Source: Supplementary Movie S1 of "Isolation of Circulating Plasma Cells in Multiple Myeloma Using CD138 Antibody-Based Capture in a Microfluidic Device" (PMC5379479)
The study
The authors build a microfluidic chip with 16 parallel channels whose surfaces are coated with antibody against CD138, a plasma cell surface marker, and test it for isolating circulating plasma cells from blood in multiple myeloma.

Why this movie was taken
It is part of the description of the device. Fluorescently labelled plasma cells suspended in PBS, without blood, are introduced into the channels. The spiked cells in this study are RPMI-8226 human myeloma cells pre-labelled with CellTracker green; the movie legend itself says only plasma cells. Labelled cells appear bright on a grey image. The angled, V-shaped lines are herringbone grooves, 40 µm deep, in the channel's upper surface at 45° to its axis, intended to stir the fluid; their off-centre apex switches sides at intervals. Channels are 900 µm wide by design. There is one view with black side margins. No scale bar, clock, frame interval, flow direction or flow rate is given for this movie.

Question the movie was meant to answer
How do labelled cells behave within the herringbone channel, in position and in focus, while the suspension is passed through it?

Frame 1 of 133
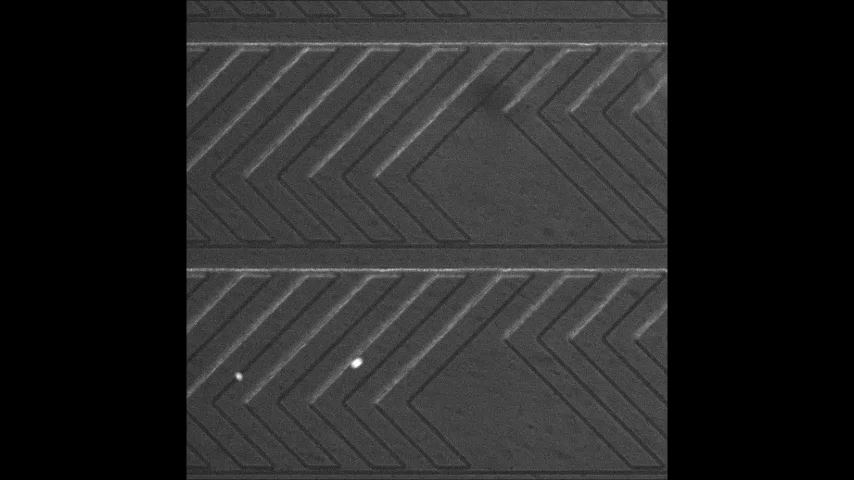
Labelled plasma cells are being carried through a chip built to catch them by CD138 (syndecan-1), a heparan sulphate proteoglycan that they display densely on their surface. Antibody on the channel surfaces can bind it only if a cell touches them. In smooth laminar flow, a cell tends to stay on its streamline and may pass without contact. The herringbone grooves overhead are meant to drive sideways, rotating currents, and the switch in apex side, visible midway along each channel here, should rearrange those currents and bring more cells to a surface. The movie probes this transport: a cell's path shows sideways movement, while changes in focus hint at changes in depth. If the cells are the CellTracker-loaded RPMI-8226 line, the dye fills the cytoplasm, so brightness marks the cell body and does not report CD138 or binding.

At this moment the suspension is sparse. The lower channel holds two labelled cells or small clusters, both beneath the long groove arms upstream or downstream of the switch; the neighbouring channel shows none. One is larger and brighter, appearing roughly 50 µm long against the 900 µm channel, too large for a typical single myeloma cell, so it is probably a doublet or enlarged by glare, blur or motion. A single frame cannot tell whether either is drifting or captured.

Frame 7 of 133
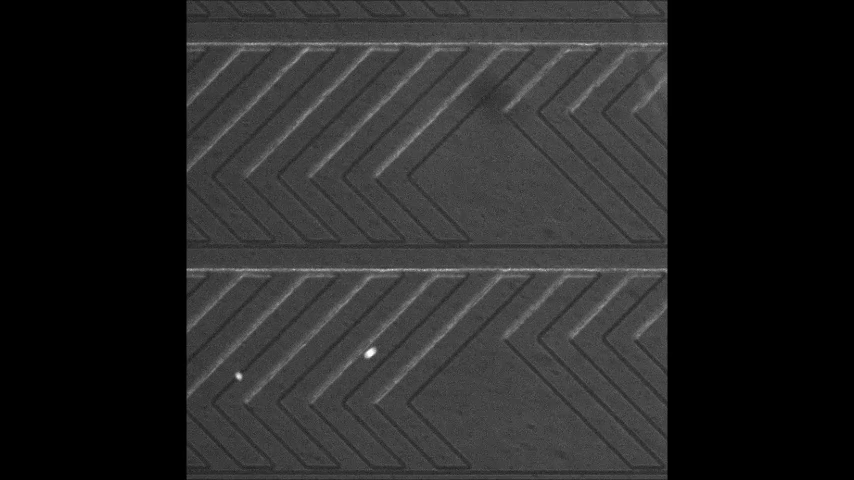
The herringbone is now steering a cell sideways. The brighter cell or doublet has travelled roughly 70 µm obliquely, about 60 µm along the channel and 40 µm toward the side wall, on a path close to the slant of the groove overhead and staying within its outline. This fits a cell carried by fluid channelled along the groove, so it is probably riding inside it or just beneath; its depth is not measured. Its axial drift toward the apex switch suggests that flow runs that way, placing both cells upstream of the switch. Its elongation follows its path, so motion blur may contribute to its apparent size, although a doublet remains possible.

The smaller cell has not moved while its neighbour was carried along, so it is probably attached. CD138 binding could hold it, but so could nonspecific sticking or lodging at the groove edge, where it appears to sit.

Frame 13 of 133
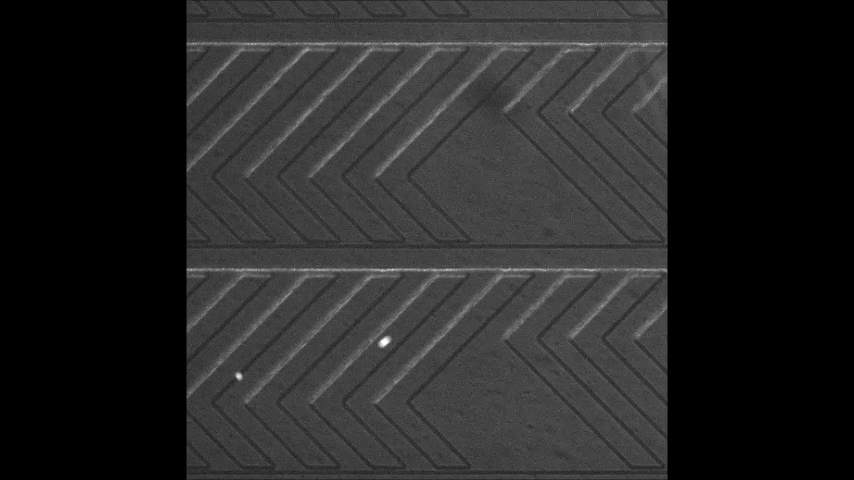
The groove is still carrying the bright cell or doublet sideways, but its fluid does not keep it strictly parallel to the walls. The cell has moved about 65 µm further along the channel and 50 µm toward the side wall, at a similar pace to before. This path is slightly shallower than the 45° groove, so the cell has shifted from near the groove's upstream edge to more than a third of the way across. That fits groove-guided flow with a smaller component along the channel, as expected near the groove mouth, where the main stream passes beneath. Its steady travel argues against attachment, and its brightness and sharpness show no clear change, so there is no sign of a large change in depth.

The smaller cell still has not moved, strengthening the case that it is held. It lies on the downstream edge of its own groove, where crossing flow could probably press a cell against a surface, but CD138 binding and nonspecific lodging remain indistinguishable.

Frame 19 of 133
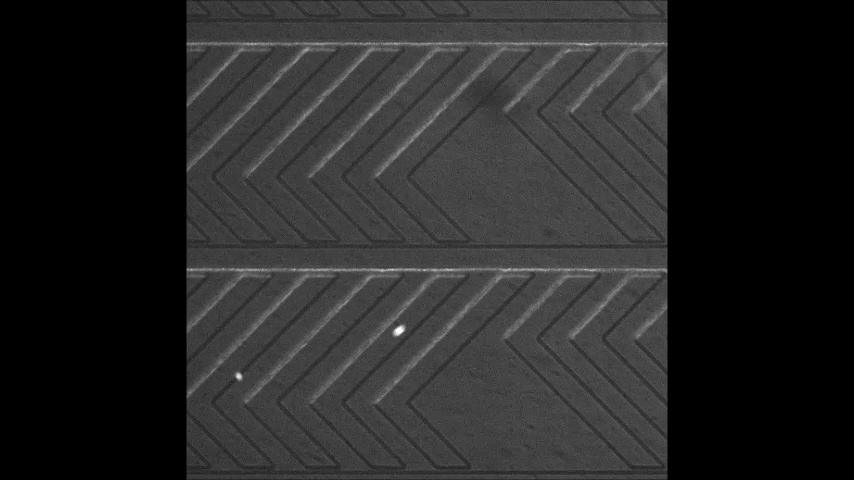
The groove's sideways current is still sweeping the bright cell or doublet toward the side wall. It has gone about 65 µm further along the channel and 50 µm sideways, bringing its total sideways shift since the first frame to roughly 140 µm, far more than cell diffusion would give. Its path remains slightly shallower than the groove, and it now lies near the groove's midline, supporting groove-guided flow with a small component along the channel. If this continues, the cell will probably reach the groove's downstream edge, where it could pass back beneath the ridge or touch a surface.

Its brightness, sharpness and elongation along the path are little changed. A doublet in shear might tumble, so this steady orientation leans toward motion blur, though weak shear in the image plane could also keep a doublet aligned.

The smaller cell has withstood the flow without slipping or rolling, consistent with firm attachment or lodging.

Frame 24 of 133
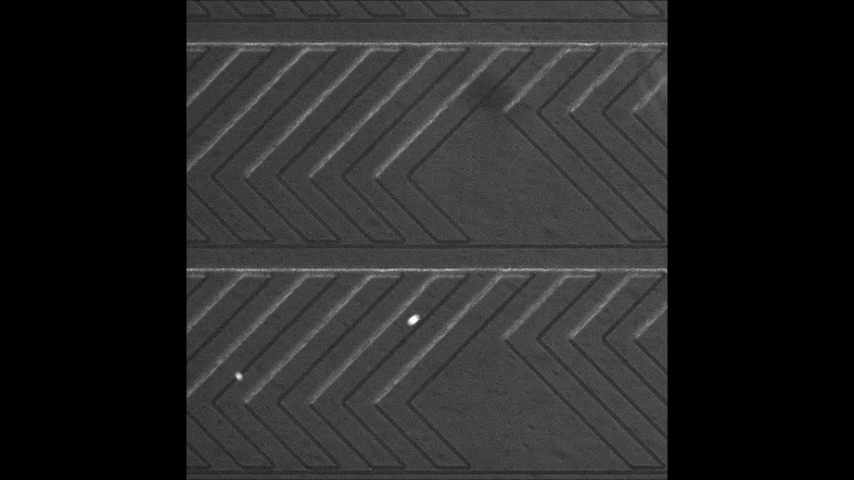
The bright cell or doublet is being carried across the groove as well as along it, as fluid crosses the groove mouth. It has gained another 65 µm or so along the channel and 45 µm sideways, about 185 µm sideways in all. Its path again runs shallower than the groove, taking it past the midline to roughly two-thirds of the way toward the downstream edge. This supports the earlier expectation: at this drift it would reach that edge before the side wall. There, fluid leaving the groove could carry it down beneath the ridge, or the cell could brush the groove's side, a chance for CD138 to meet antibody. Neither has happened yet, and its unchanged brightness and focus give no sign of a descent.

The cell advances in steps, but the pauses probably reflect repeated images, so they are not evidence of transient tethering. The smaller cell remains held.

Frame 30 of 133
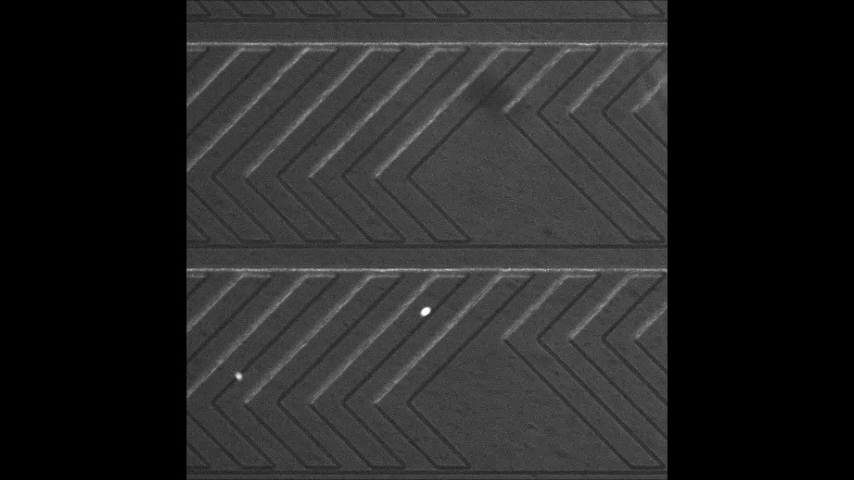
The groove's current is still drawing the bright cell or doublet toward the side wall and slowly across to the groove's downstream edge. It has moved about 55 µm further along the channel and 40 µm toward the wall, roughly 230 µm sideways in all, and now lies nearly three-quarters of the way across, its outline almost meeting that edge in projection. It has not crossed the edge or stopped, so nearness in this view does not show contact with a surface.

The cell is slowing: it covered about 65 µm, against about 80 µm in each of the last few equally spaced exposures. It also looks shorter and rounder, as expected if much of its earlier elongation was motion blur. Slower fluid beside the groove's side or near its closed end could explain this, although a small depth change could also alter its outline.

The smaller cell remains held, with no slip or roll.

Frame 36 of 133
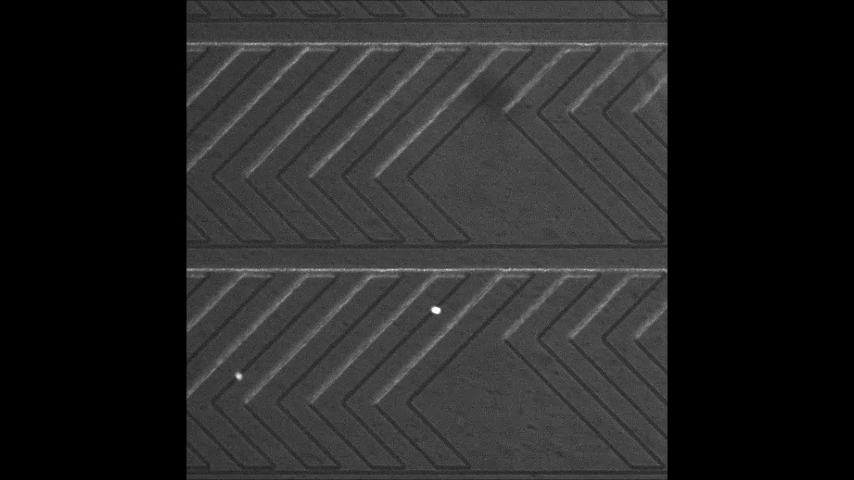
The bright cell or doublet has reached the groove's downstream edge, and the sideways current has stopped carrying it toward the side wall. It moved about 45 µm along the channel but only about 5 µm sideways, its outline now straddles the edge, and its short streak already points slightly inward. This is the exit anticipated earlier: fluid leaving the groove probably sweeps the cell back under the ridge, into the main stream. It remains bright and sharp, so any descent is not resolved by focus.

Its long axis has swung with its path and its length has shrunk as its pace fell, favouring motion blur over a doublet turning at the edge.

The cell has now slowed to little more than half its pace in the middle of the groove. Close passage by the groove's side or roof could do this, and so could brief contact. The smaller cell is held on the same kind of edge in another groove, so contact here is plausible, but the bright cell has not stopped; renewed travel would argue against capture.

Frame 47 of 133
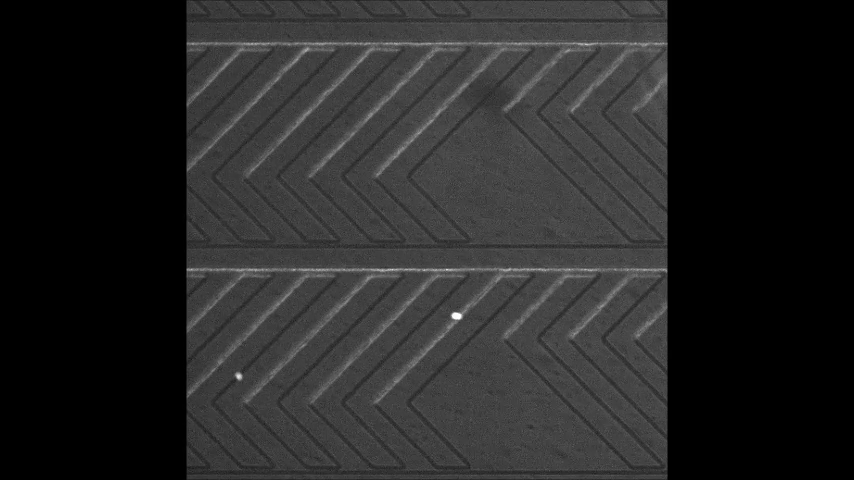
The bright cell or doublet has left the groove edge without lasting capture and crossed beneath the ridge to the upstream edge of the next groove. Because the ridge is solid down to the main channel's roof, this crossing places the cell in the main channel. If it had been riding inside the groove it has descended, although its focus shows no clear change.

Its sideways drift has also reversed: over about 90 µm along the channel, it moved roughly 25 µm away from the side wall. Fluid crossing an oblique ridge may be deflected in this way locally, or the cell may have met the return limb of the rotating current beneath the grooves. The next groove may draw it wallward again if it is still close to the roof.

The cell kept moving, in two even steps of 45–50 µm, against about 80 µm during the groove ride. Slow fluid near the roof is the likeliest reason, though a drop in flow rate is also possible. There is no sign of a stop; contact or a bond too brief to show between exposures cannot be excluded, but no adhesion lasted. The smaller cell remains held.

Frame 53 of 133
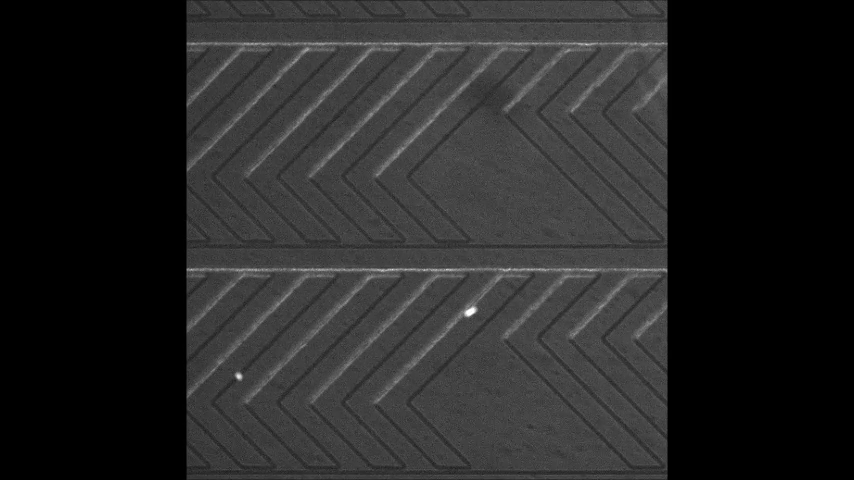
The next groove has begun to take hold of the bright cell or doublet's motion, turning it back toward the side wall, as expected if it had stayed close to the roof. The cell has advanced about 65 µm along the channel and just under 20 µm wallward, and now lies just inside the groove's upstream edge. The quick re-entry suggests that it passed only shallowly beneath the ridge, so its inward swing there was more likely local deflection of fluid crossing the oblique ridge than a deep return current.

Its long axis has swung from slightly inward to obliquely wallward, following its course, and its streak has lengthened again as it sped up, which favours motion blur. Its pace has risen from just under 50 to about 65 µm between exposures, which fits release from slow fluid near the ridge.

It still moves freely; the smaller cell remains held.

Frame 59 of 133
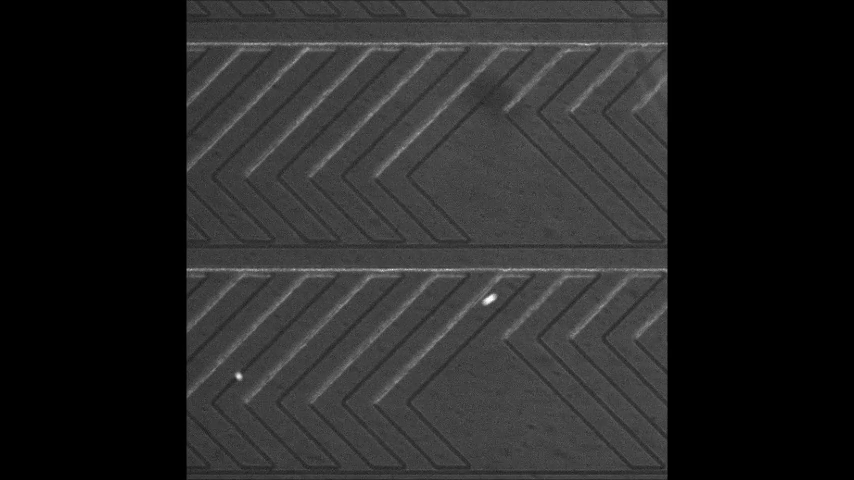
The second groove now has the bright cell or doublet fully in its sideways current, and its ride resembles the one in the first groove. The cell has gone about 80 µm further along the channel and 50 µm toward the side wall, again on a path shallower than the groove, and is now about a third of the way across it. So it was not shed into the bulk flow at the ridge; it is probably still inside or just beneath the grooves, repeatedly drawn wallward and released.

Its pace has recovered at least to that of the first ride, so the slowing near the ridge was probably local rather than a drop in pumping. Its outline has lengthened along its path as it sped up, further favouring motion blur, though a doublet remains possible.

This is the last groove before the apex switch, and its closed end lies about 100 µm further wallward. The smaller cell remains held.

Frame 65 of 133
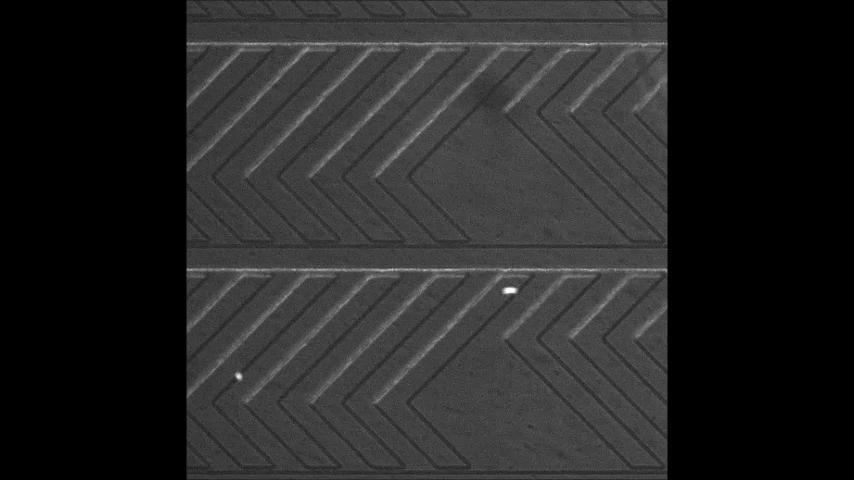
The second groove is releasing the bright cell or doublet from its wallward current, much as the first did. Over this interval the cell advanced about 90 µm along the channel but only 40 µm toward the side wall. It now lies roughly two-thirds of the way across the groove, with its leading end almost at the downstream edge. Its long axis has swung from oblique to axial, suggesting that the turn is under way. The groove's closed end is about 60 µm away, so fluid there can no longer run along the groove and probably turns out beneath the ridge, taking the cell with it.

Unlike at the first edge, the cell has not slowed, so nothing suggests contact or tethering. It is probably carried by fluid slightly clear of the surfaces. Its elongation has again followed its course, further favouring motion blur, and its focus gives no sign of descent. The smaller cell remains held.

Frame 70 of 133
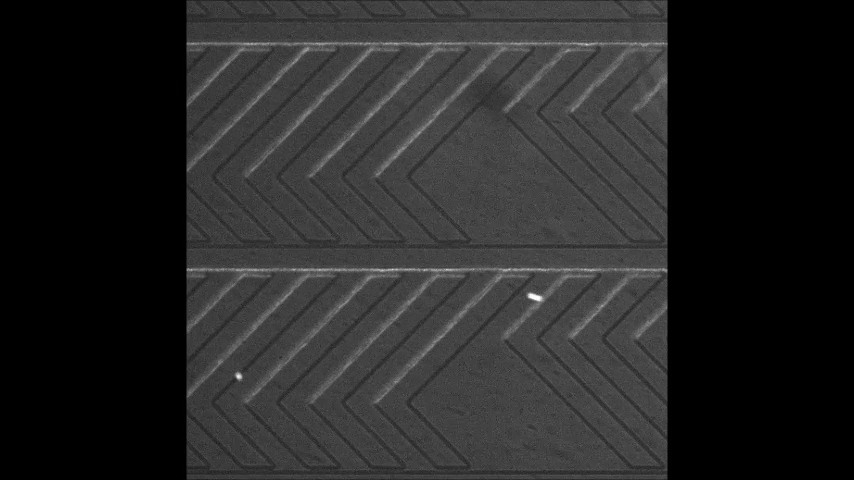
The second groove has released the bright cell or doublet without capturing it, and the cell is passing beneath the ridge toward the first groove beyond the apex switch. It advanced about 110 µm along the channel while its sideways drift reversed, taking it 25–30 µm away from the side wall; its leading end now meets the next groove's upstream edge. Having moved inward at both ridges and wallward in both grooves, it supports local deflection of fluid crossing the oblique ridges, although a contribution from a returning current remains possible.

This crossing is clearly faster than the first, which fits fluid farther from the roof, where drag is lower. The earlier slowing was therefore not inherent to crossing a ridge; it may have reflected closer passage or brief contact. Focus still does not resolve the depth. The cell's long axis has turned inward with its path, again favouring motion blur.

The smaller cell remains held.

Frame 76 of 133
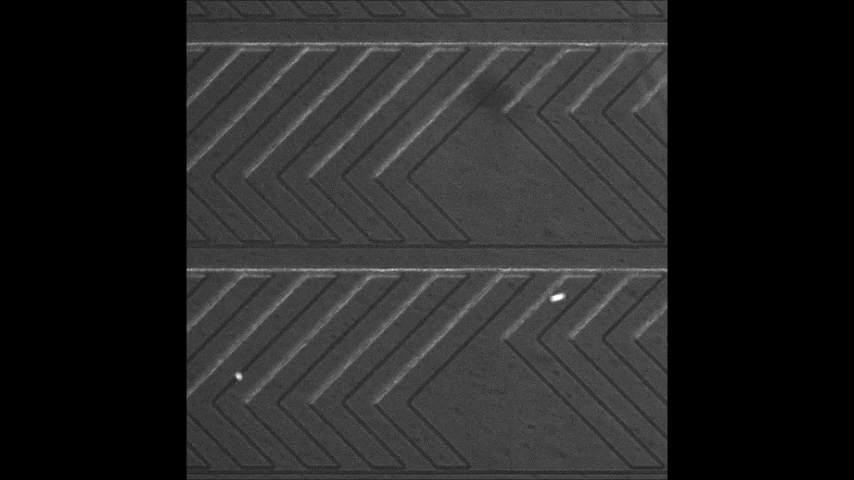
The first short groove arm beyond the apex switch is now turning the bright cell or doublet back toward the side wall. The cell advanced about 100 µm along the channel with almost no net sideways shift, and it now lies about a third of the way across the groove. Its long axis has swung from inward to wallward, suggesting that it finished its inward deflection and then began to climb wallward, the two roughly cancelling.

The switch has not reversed the cell's steering. Already on the wall side of both apex positions, it meets an arm with the same slant, only shorter. The switch redirects the groove flow most directly for cells lying between the old and new apex; this cell probably just enters a narrower rotating current.

Its pace is close to that of the last crossing, and its focus shows no clear change over this interval, so nothing suggests contact. Its axis again appears to follow its course, as motion blur would predict. The smaller cell remains held.

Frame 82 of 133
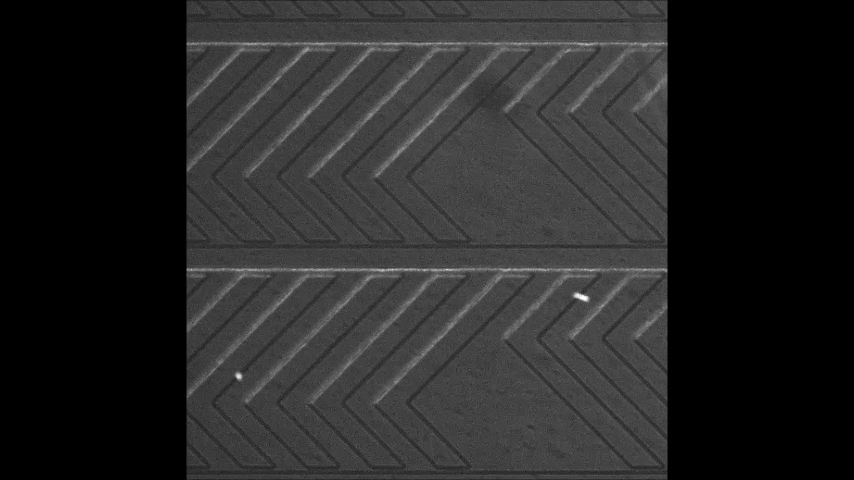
The short groove arm has released the bright cell or doublet without capturing it. The cell advanced about 105 µm along the channel and now straddles the groove's downstream edge, with its leading end beneath the ridge. Its net sideways shift is again close to zero. Its long axis has swung from wallward to inward, which suggests that it finished a brief wallward climb and has begun the inward deflection seen at the two earlier ridges.

This groove has therefore steered the cell only back and forth, whereas the first carried it more than 200 µm wallward. The side wall, about 120 µm away, probably limits further sideways flow, and a shorter arm or a deeper path could also weaken the steering. The cell's image is now about a fifth narrower across its path than in the first groove, probably more than its faster motion would thin it, which hints at a gradual change in depth; uneven focus across the view could do the same. In simulations, herringbone grooves drive two counter-rotating cross-flows (PMC6952986), which should turn downward near this wall, but the image does not show which way the cell has moved.

Its steady pace argues against tethering at the edge, and its axis still fits motion blur along its path. The smaller cell remains held.

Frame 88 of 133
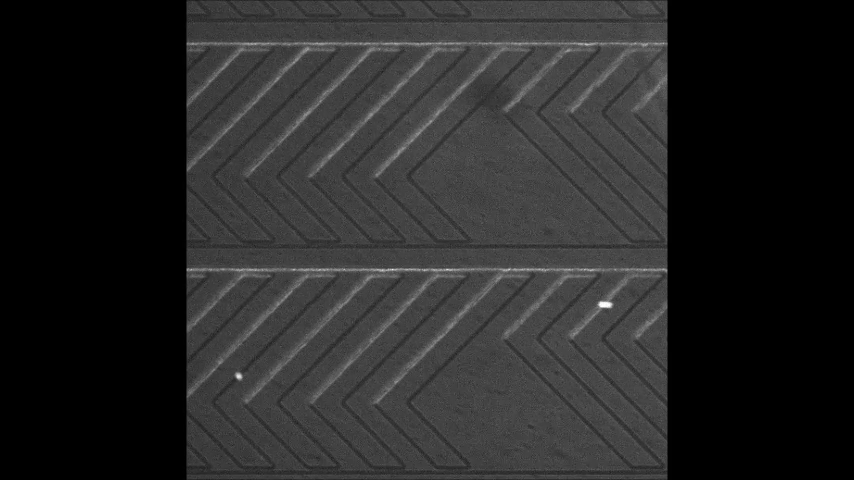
The ridge has again deflected the bright cell or doublet inward, and the cell has now reached the second short groove arm. It advanced about 105–110 µm along the channel and 30–35 µm away from the side wall, and its outline straddles this groove's upstream edge. A third inward swing beneath a third ridge strengthens the link to fluid crossing these oblique ridges.

The balance has changed, however. The long grooves more than offset each inward swing, but the cell is now about 150 µm from the wall, compared with roughly 120 µm as it reached the previous groove. The short arm's wallward pull therefore seems too weak to compensate; a deeper path, or inward return flow near the wall, could contribute.

Its axis has turned from inward to axial, suggesting that the deflection is ending. Its steady pace and unchanged focus show neither tethering nor descent. The smaller cell remains held.

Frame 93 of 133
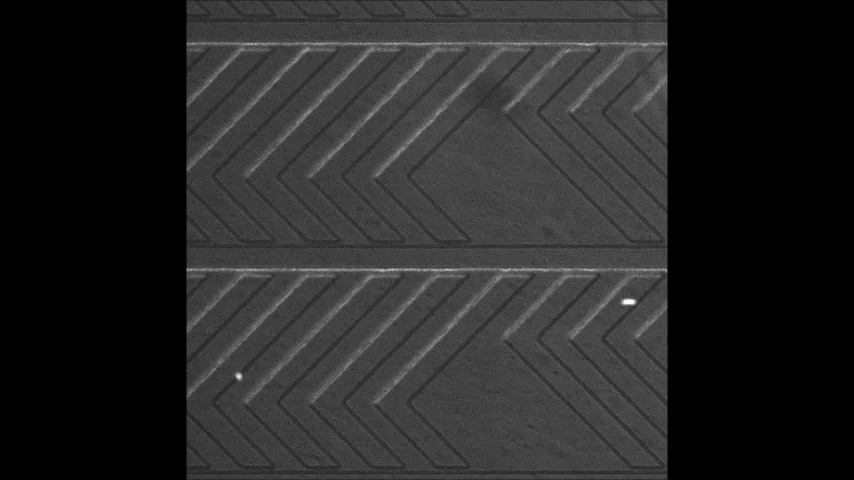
The second short groove arm is again drawing the bright cell or doublet toward the side wall, but only weakly. The cell advanced about 100 µm along the channel and just 10–15 µm wallward, and now lies roughly two-thirds of the way across the groove, with its leading end close to the downstream edge. It has recovered less than half of the sideways distance lost beneath the last ridge, and remains about 140 µm from the wall. This supports the earlier reading that the wallward pull no longer outweighs the inward swings. A shorter groove arm, a slightly deeper path or nearby return flow could each explain it.

The cell's long axis is almost axial, matching its nearly straight course and still favouring motion blur. Its steady travel and unchanged focus give no sign of tethering or a large depth change. The smaller cell remains held.

